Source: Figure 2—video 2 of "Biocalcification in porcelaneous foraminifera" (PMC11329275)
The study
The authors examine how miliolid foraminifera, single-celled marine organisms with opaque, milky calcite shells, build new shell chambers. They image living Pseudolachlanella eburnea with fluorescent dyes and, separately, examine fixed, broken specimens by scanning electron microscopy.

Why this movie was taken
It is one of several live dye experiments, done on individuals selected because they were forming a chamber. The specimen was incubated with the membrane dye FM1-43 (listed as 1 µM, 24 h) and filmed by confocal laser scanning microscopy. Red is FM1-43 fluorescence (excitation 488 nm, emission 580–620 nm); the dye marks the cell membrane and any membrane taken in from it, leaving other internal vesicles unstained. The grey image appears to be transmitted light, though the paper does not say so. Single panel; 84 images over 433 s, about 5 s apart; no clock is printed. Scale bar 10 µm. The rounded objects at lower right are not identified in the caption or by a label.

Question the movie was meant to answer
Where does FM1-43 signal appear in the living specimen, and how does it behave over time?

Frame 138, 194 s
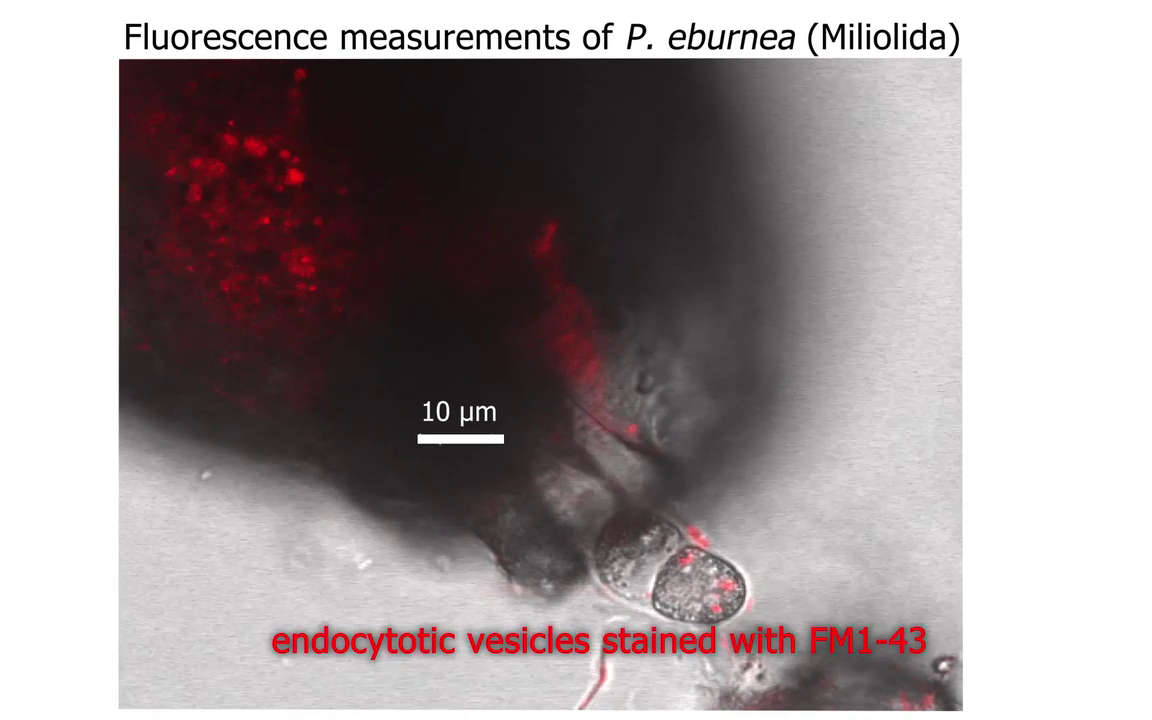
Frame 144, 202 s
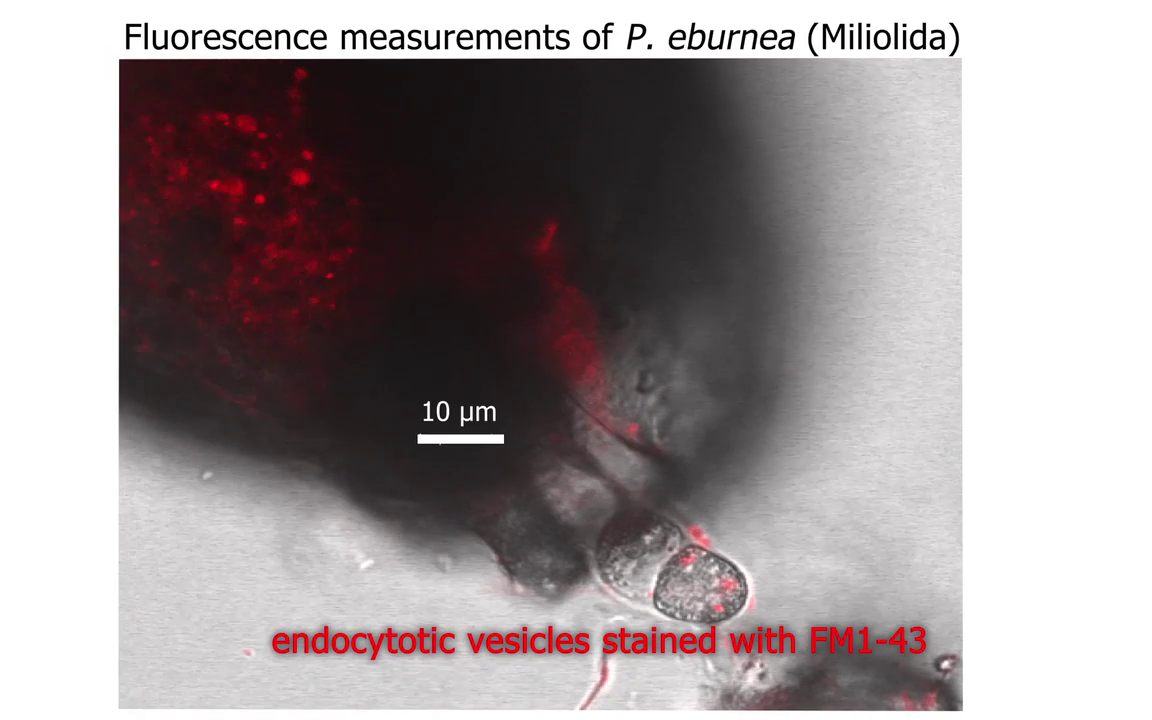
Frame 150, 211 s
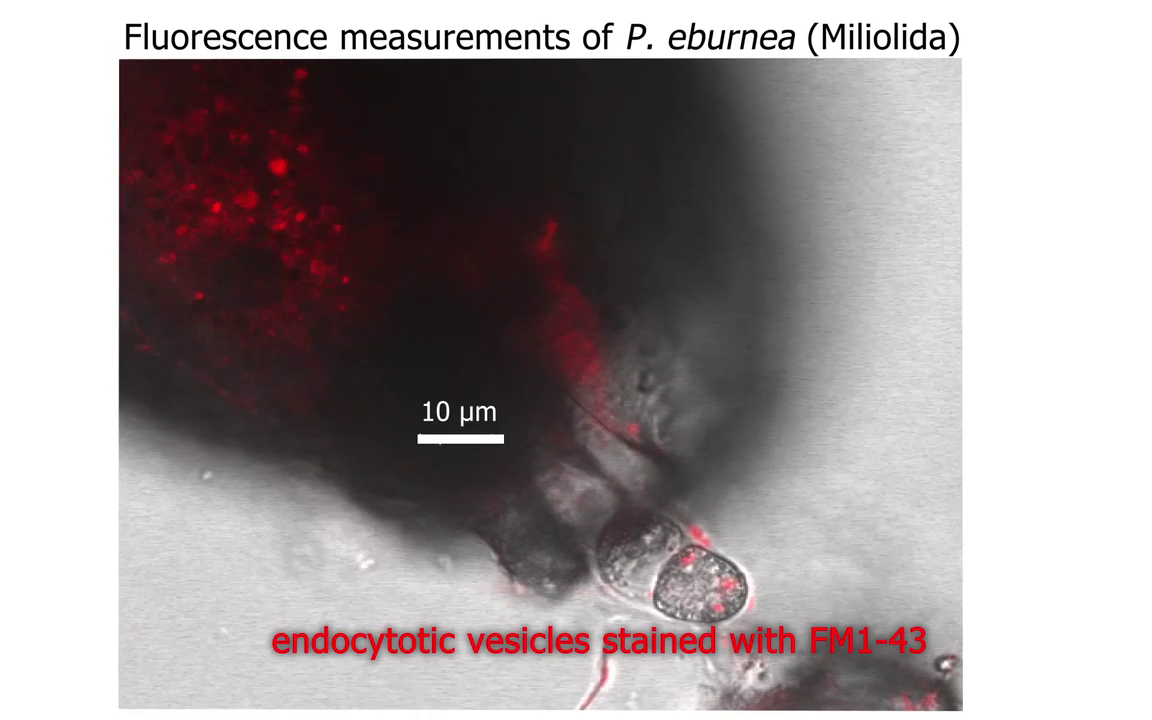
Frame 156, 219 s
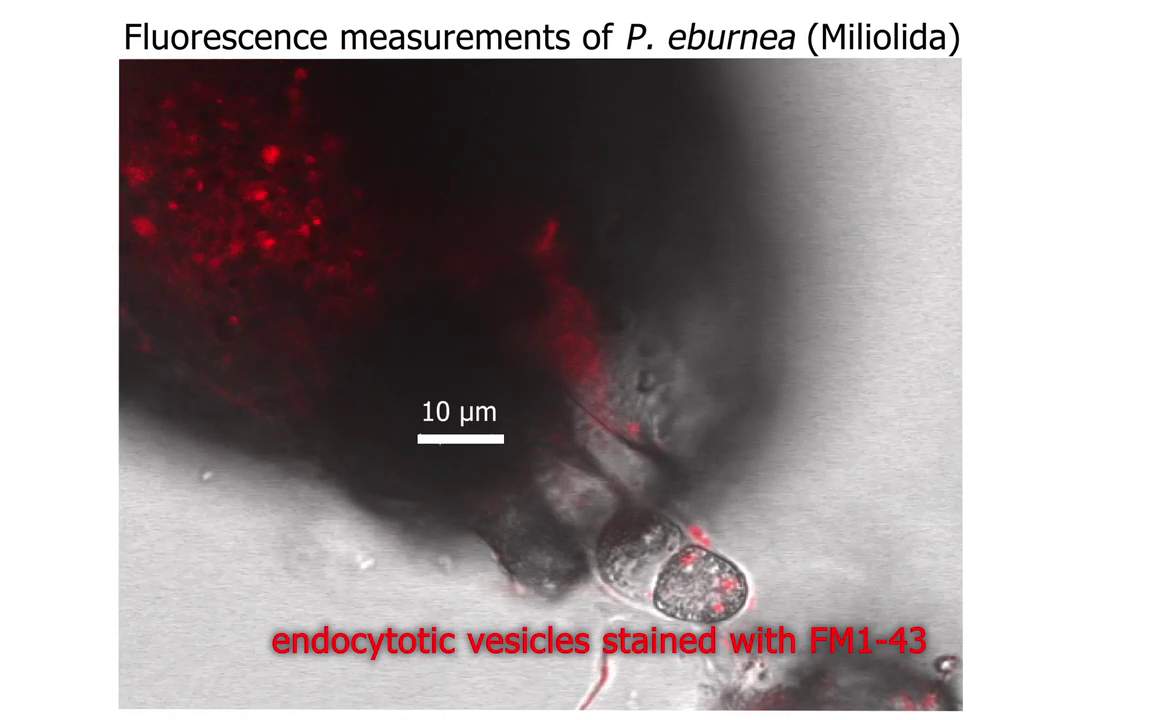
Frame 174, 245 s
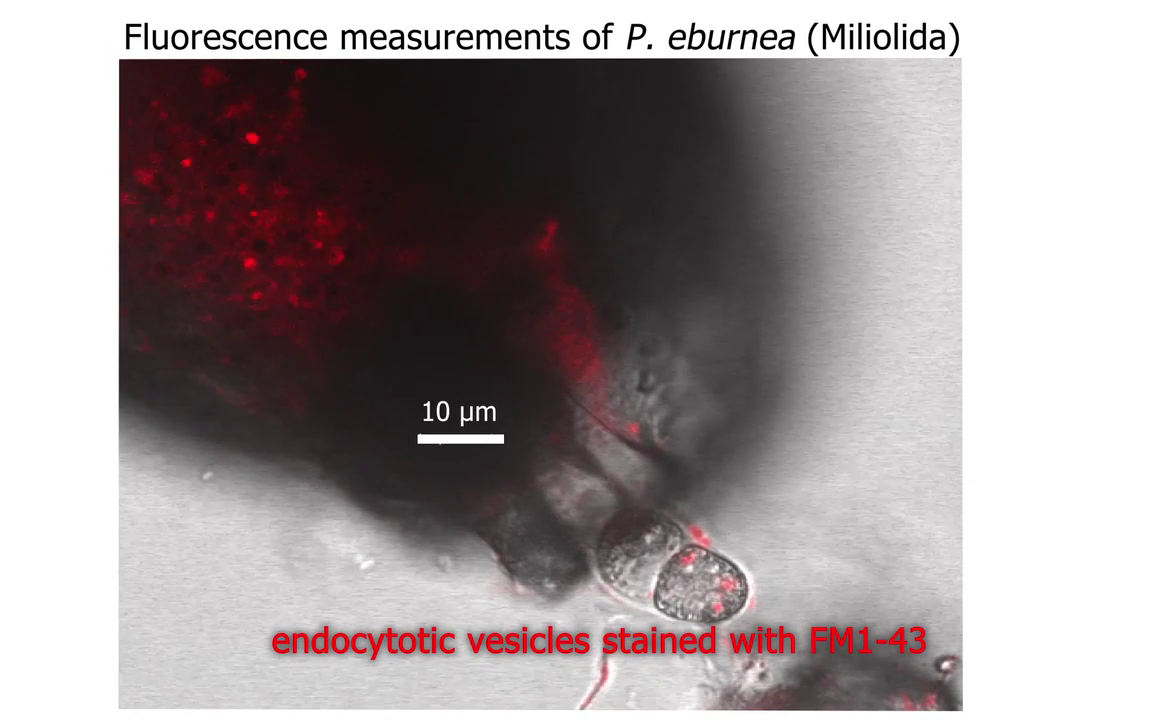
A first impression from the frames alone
A single unlabelled body about 8 µm wide travels through the streaming cytoplasm. Seen: a round-to-oval region with much weaker FM1-43 haze is distinct at 202, 211 and 219 s. It keeps nearly the same size, moves several micrometres per image update on a curved path, has a labelled punctum at its flank, and is gone by about 236 s. The ordinary dark gaps are only 1-2 µm wide, so this is a different class of object. Inference: constant size during motion favours one discrete body (nucleus, large vacuole or engulfed alga) over a temporary hole between streams. A nucleus moving micrometres in seconds would be striking. A large seawater vacuole without a visible FM1-43 rim would matter for the calcification model, because it would not look like recently internalised surface membrane. Its entry at 194 s from the deeper edge is less certain.

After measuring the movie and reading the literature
A large unstained area drifts through the cytoplasm
Once in one filmed cell, a sharp-edged unstained area about 7–9 µm wide crossed the moving cytoplasm; it is probably a single object, but the movie cannot say whether it is a swallowed alga, a nucleus or a vacuole.

What the movie cannot give comes first: there is no DNA dye, chlorophyll channel or depth series, so identity is untested; and the one test of transport I could run, whether nearby cytoplasm moves with the body, did not show it.

The observation stands. In cytoplasm where dark gaps are typically 1.4 µm wide, one much larger dark area appears in one specimen, once, in 5 of 52 distinct images: two clear, one weaker, one cut by the panel edge, one residue. Its area is 55–61 µm² in three images at one threshold, but at a stricter one it falls from 47 to 30 µm² in the third. The four largest of 402 gaps are on this path in successive images. It moves 4–8 µm per image; the first step is biased because the body is truncated, so I claim no slowing. It enters from outside the field, not demonstrably from a deeper layer.

A single discrete body is the likeliest reading. A temporary gap between streams keeps about one chance in ten, because nearby patches matched the body's step in only 16 of 158 cases and the outline is not perfectly constant. The patch vectors scatter widely, so sampling every 8.4 s is probably too coarse for that test; it does not show independent motion either.

The seawater reading, which gave the finding its weight for the calcification model, is disfavoured. In the calcein movie, where ingested seawater should glow, round dark areas also occur; all four measured were about 40 inside against 105–127 outside. They belong to another specimen, look smaller, have an uncertain scale, and may be another class of object. The absent FM1-43 rim proves little, since the edge is blurred over 1.5–2 µm in a compressed export.

The ordinary candidate is an engulfed alga or food body. The authors report moving algal cells, and chlorophyll bodies in video 3 reach 9.6 µm, but 90% are below 6.1 µm, so the fit is at the extreme. A nucleus fits shape and dye exclusion. Other vacuoles are possible: clear round areas are visible in Fig. 2C, and large vacuoles in streaming cytoplasm are published for another live miliolid, PMC5094710.

None of the figures opened shows this body, including Fig. 2B, the still of this view, and the passages read do not mention it. What is left as new is one unidentified passing inclusion in one cell. Imaging FM1-43 with a DNA dye and chlorophyll would decide.

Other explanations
Needed tests that cannot be run on this movie: DNA dye, chlorophyll, fluid dye in the same cell, z-series.

(1) Nucleus, about 25%. FOR: roundish, dye-excluding, only one seen; a nucleus of this order is plausible (background knowledge). AGAINST: no DNA dye. If the calcein dark bodies are the same class, their 5 separate runs need either several nuclei or one recirculating.

(2) Vacuole not recently filled with seawater, about 13%. FOR: clear round areas in transmitted light in Fig. 2C1/C2. AGAINST: nothing specific.

(3) Large seawater compartment without an FM1-43 rim, about 5%. FOR: the model in Fig. 5 draws seawater spaces among cytoplasmic strands beside the new chamber. AGAINST: in the calcein specimen the comparable large areas are calcein-dark, 37–45 inside versus about 105–127 at 3.5 µm (4 of 4 measured); different specimen, smaller, identity with this body unproven. The missing rim is weak evidence, given the 1.5–2 µm edge blur.

(4) Temporary gap between streams, about 10%. FOR: no co-motion shown, outline less compact in images 25–26, strict-threshold area falls. AGAINST: four largest of 402 gaps lie on one successive path.

(5) Bleaching, focus or splicing, about 2%. AGAINST: local, moving, neighbouring vesicles bright in the same images.

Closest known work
Nearest: PMC5094710 (opened), live miliolid Amphisorus, calcein AM: streaming cytoplasm with vacuoles of 10–20 and 20–50 µm. Same: large dark compartments in living miliolid cytoplasm. Different: species, dye, vacuoles identified there. Left as new: one FM1-43-negative body of unknown identity followed through one P. eburnea.
PMC11329275 (opened, source): algal cells move within this species' cytosol; recognised by chlorophyll, not followed in FM1-43.
PMC10569721 (opened): miliolid Hauerina, diatom plastid clusters up to about 50 µm; no motion.
PMC10936158 (opened): nuclear volumes in fixed Allogromia; no nuclear motion in passages returned.
PMC12399780 (opened): Bolivina vacuoles, 9–33 µm in the proloculus, fixed.
PMC10284544 (opened): moving Ca vesicles in Ammonia; no large dark body in passages returned.
PMC2131778, PMC6775453 (abstracts only): algae carried by streaming in Paramecium; nuclei dragged with cytoplasm in an oomycete.

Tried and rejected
Claim that the body co-moves with adjacent cytoplasm: withdrawn after the body-excluding test; earlier agreement used patches that overlapped the body. Laplacian blob search was dominated by image edges, replaced by background-normalised measures. First array load failed on memory. First video 3 algal sizes used a wrong bar, redone in a check with a bar length read by eye because automatic detection failed. Video 4 algal sizes not used, bodies merge. Rim search: none detected at this resolution.

